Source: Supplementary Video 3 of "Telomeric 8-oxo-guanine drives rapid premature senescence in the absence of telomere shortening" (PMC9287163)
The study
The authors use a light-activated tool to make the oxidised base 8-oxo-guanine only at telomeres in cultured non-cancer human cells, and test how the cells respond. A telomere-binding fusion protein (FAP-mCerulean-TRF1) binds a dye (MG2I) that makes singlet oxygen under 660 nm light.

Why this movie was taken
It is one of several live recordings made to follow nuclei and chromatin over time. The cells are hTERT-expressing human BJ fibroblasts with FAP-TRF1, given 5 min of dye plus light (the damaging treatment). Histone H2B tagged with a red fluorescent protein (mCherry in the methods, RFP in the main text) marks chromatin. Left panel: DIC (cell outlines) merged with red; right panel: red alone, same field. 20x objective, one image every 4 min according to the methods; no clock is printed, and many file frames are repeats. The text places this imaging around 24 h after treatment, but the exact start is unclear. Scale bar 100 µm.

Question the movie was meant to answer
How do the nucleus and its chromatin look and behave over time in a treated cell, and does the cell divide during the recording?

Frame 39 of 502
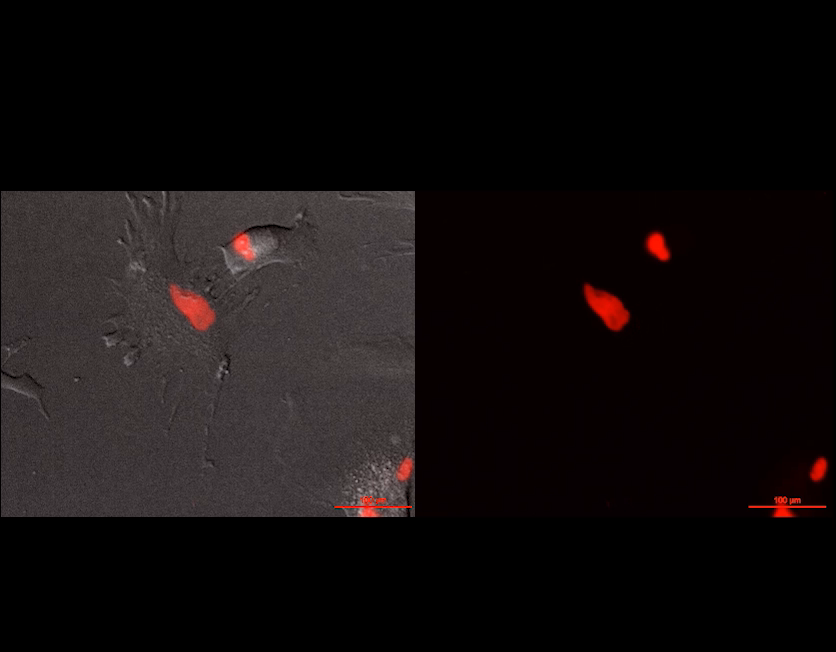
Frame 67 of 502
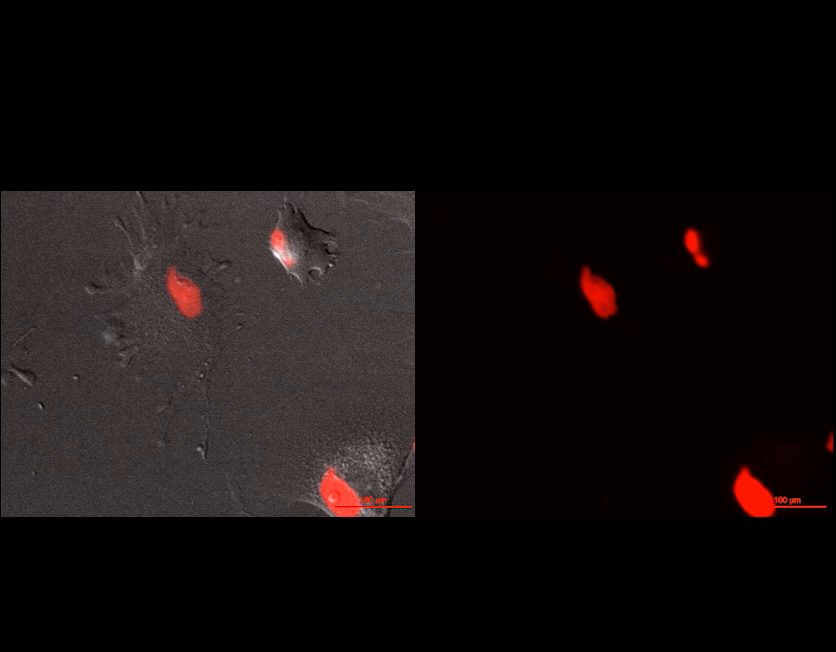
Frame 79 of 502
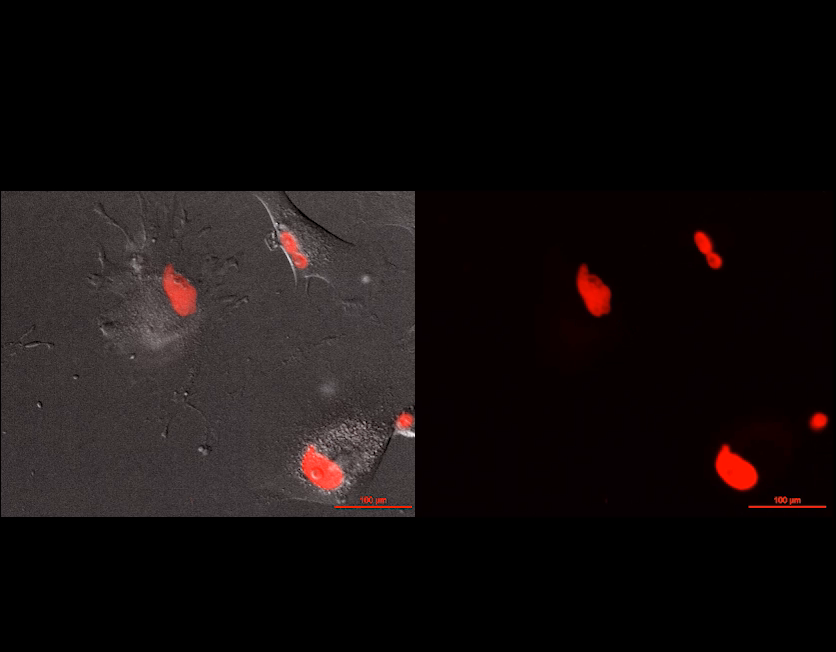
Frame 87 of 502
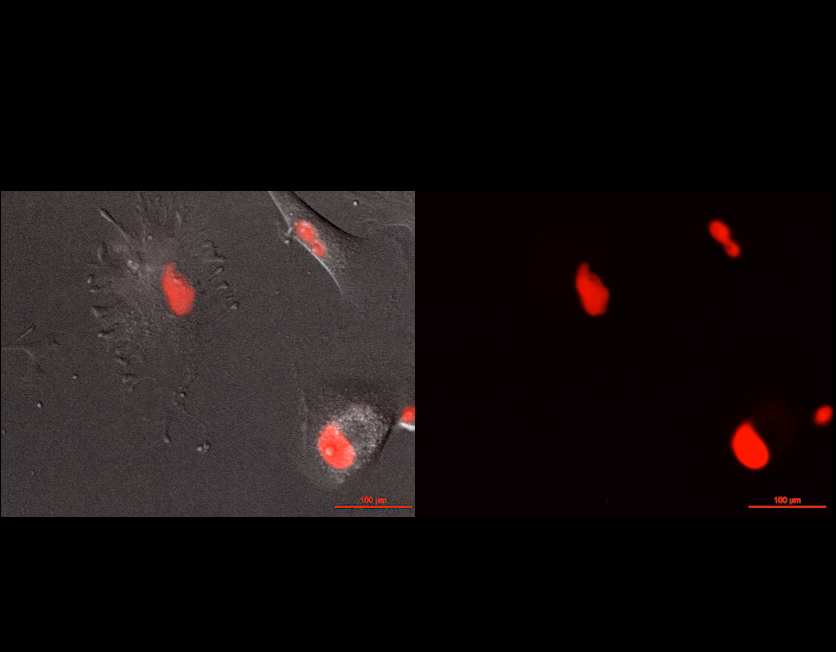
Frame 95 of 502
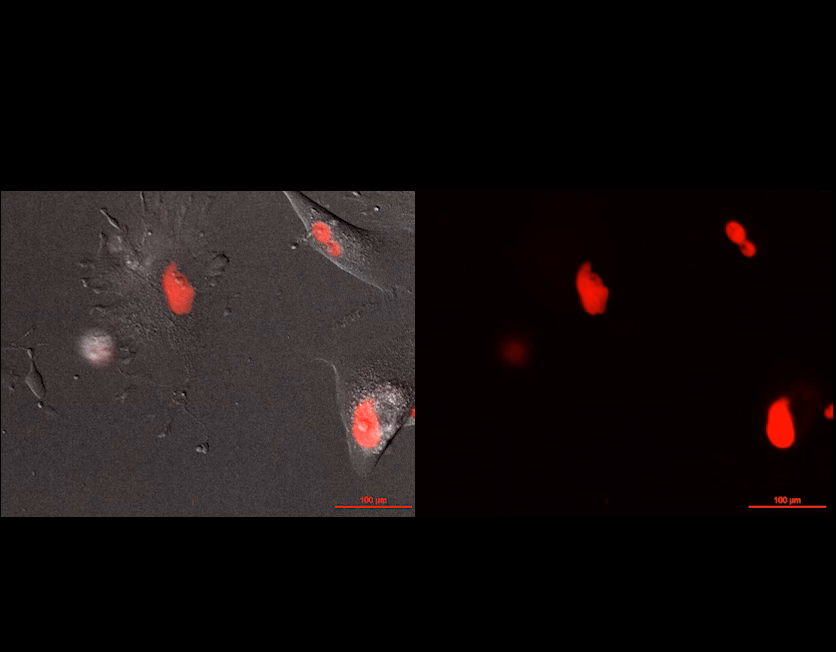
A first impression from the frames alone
Nuclear knobs build up on one side, next to a dim chromatin zone, hours before the beaded finger. Seen: the close-ups show a small bump at a corner of the nucleus at 39-67, one distinct knob by 117-131, and several short projections at 155-201, while the opposite margin stays smooth. The dim zone borders the ragged margin and moves with it. The later finger comes from the lower part of this flank. Inference: one patch of envelope may be persistently weak, so budding recurs at a defined site. The early bump suggests the weakness existed before the rounded cell arrived. Established: lamina-poor sites in other cells favour blebs with less DNA. A fold viewed edge-on would look similar.

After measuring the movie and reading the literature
Nuclear buds cluster on one flank
In one treated human skin cell, small chromatin-filled knobs build up for hours on one side of the nucleus while the opposite side stays smooth; why that side is chosen is untested.

No lamin, membrane marker, z-stack or untreated movie is available, so what causes the buds cannot be tested here. What can be seen is the following.

In one nucleus (1 of 19 tracks in four movies) knobs build up on one side. The nucleus turns by about 120 degrees, so I traced its outline in a frame that turns with it. Notches on one flank rise from 0.2 per image at the start to about 1.7 at frames 96-147 and 3.5-3.8 at 149-232, while the opposite margin scores zero throughout. Sharp and blurred images agree, and repeated frames were removed. The raggedness largely relaxes by 306-331.

Part of the first reading fails. The bump at frames 39-67 slides to the lower pole; the later knob rises separately around frame 76 and is distinct by 96-106. The early bump is therefore no evidence for a weakness at the later site, and the dim zone holds a stable position only from frame 71. The knob does precede the rounded cell's passage. The beaded finger grows from the lowest tooth of the same flank.

Video 4 has a second nucleus with one bud that keeps its side from frame 60 on. Both nuclei were selected by the authors as blebbing examples.

A possible cause is local pressing. In the main movie the retracting edge reaches the flank at 116-144, a rounded cell crosses at 126-149, and extra teeth follow at 151-154 on its exit side. In Video 4 the dark H2B hole overlaps refractile globules at frames 60-75 and fades as they leave. So bodies crossing coincide with budding in 2 of 2 nuclei. Several measurements go against this: the first knob comes before the crossing; DIC texture over the dim zone barely exceeds that of control nuclei and reverses at 233-305; the Video 4 overlap fails at frames 40, 50 and 85-100; and a nucleus with debris beside it in Video 2 stays smooth. A weak lamina patch, a plastic bleb and folds all remain possible.

The paper shows the clip as an example of interphase blebbing and puts arrows on this flank, but in the passages and figures I read (Fig 2, Extended Data Fig 3, review file) does not describe the one-sided recurrence. Persistent and repeated blebs on one nucleus are already known from other fibroblasts (PMC13761373). This is a new case of a known kind.

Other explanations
1. Intrinsic weak lamina patch (first reader), ~25%; compatible with the above. For: site kept through rotation from ~frame 76; the first knob precedes the crossing; overall lamin B1 falls after treatment in the paper. Against: the early bump offered as evidence is another feature; the raggedness relaxes after 305; no lamin imaged here.
2. Plastic bleb that simply persists once formed, ~15%. For: PMC13761373 reports this; Video 4 bud lasts ~300 file frames. Against: the teeth multiply and later regress.
3. Folds or wrinkles seen edge-on, ~12%. For: single widefield view, nucleus irregular from frame 1, area grows ~1200 to ~1500 px. Against: teeth at all focus levels; the finger at 239-246 is separated by a real gap. Not excluded without z-stacks.
4. Imaging artefact, <3%: 45 independent images at 149-260 carry the teeth and the opposite margin stays at zero.
5. Mitotic remnant: the origin of the irregular shape before frame 1 is unknown; the growth of knobs during interphase is seen.

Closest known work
Nearest opened: PMC13761373 (opened in part). Time-lapse of blebs in mouse fibroblasts and HT1080: interphase origin, long-lived, plastic, persistent rupture sites, second blebs on the same nucleus. Same: persistence and more than one bleb per nucleus. Left as new: a row of knobs on one flank after telomere-targeted oxidation, and their coincidence with bodies crossing the nucleus (2 nuclei).
PMC3206950 (opened in part): interphase budding through lamin B1 breaks, coupled to cytoplasmic blebbing. Differs: loosely attached tumour cells, minutes rather than hours.
PMC8774169 (opened in part): EM of radiation-senescent fibroblasts with blebs and invaginations. Differs: fixed cells, non-specific positions of invaginations.
Abstracts only: PMC11883270 (blebs have about half the DNA density; similar to the ~0.5 in Video 4), PMC12669966 (lamin B1 loss marks ruptured blebs), PMC5403142 (fascin and nesprin-2).

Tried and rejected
A curvature-threshold notch count was too noisy (17 notches at frame 1) and was replaced by the residual-based count, which gives ~0 on smooth nuclei. DIC texture outside the nucleus was confounded by the rounded cell. DIC texture over the dim pixels hardly separates target from controls and reverses at 233-305. Angular match of retraction fibres to later teeth has too few fibres to test. Sizes stay in pixels because the printed scale bar makes nuclei look very large.

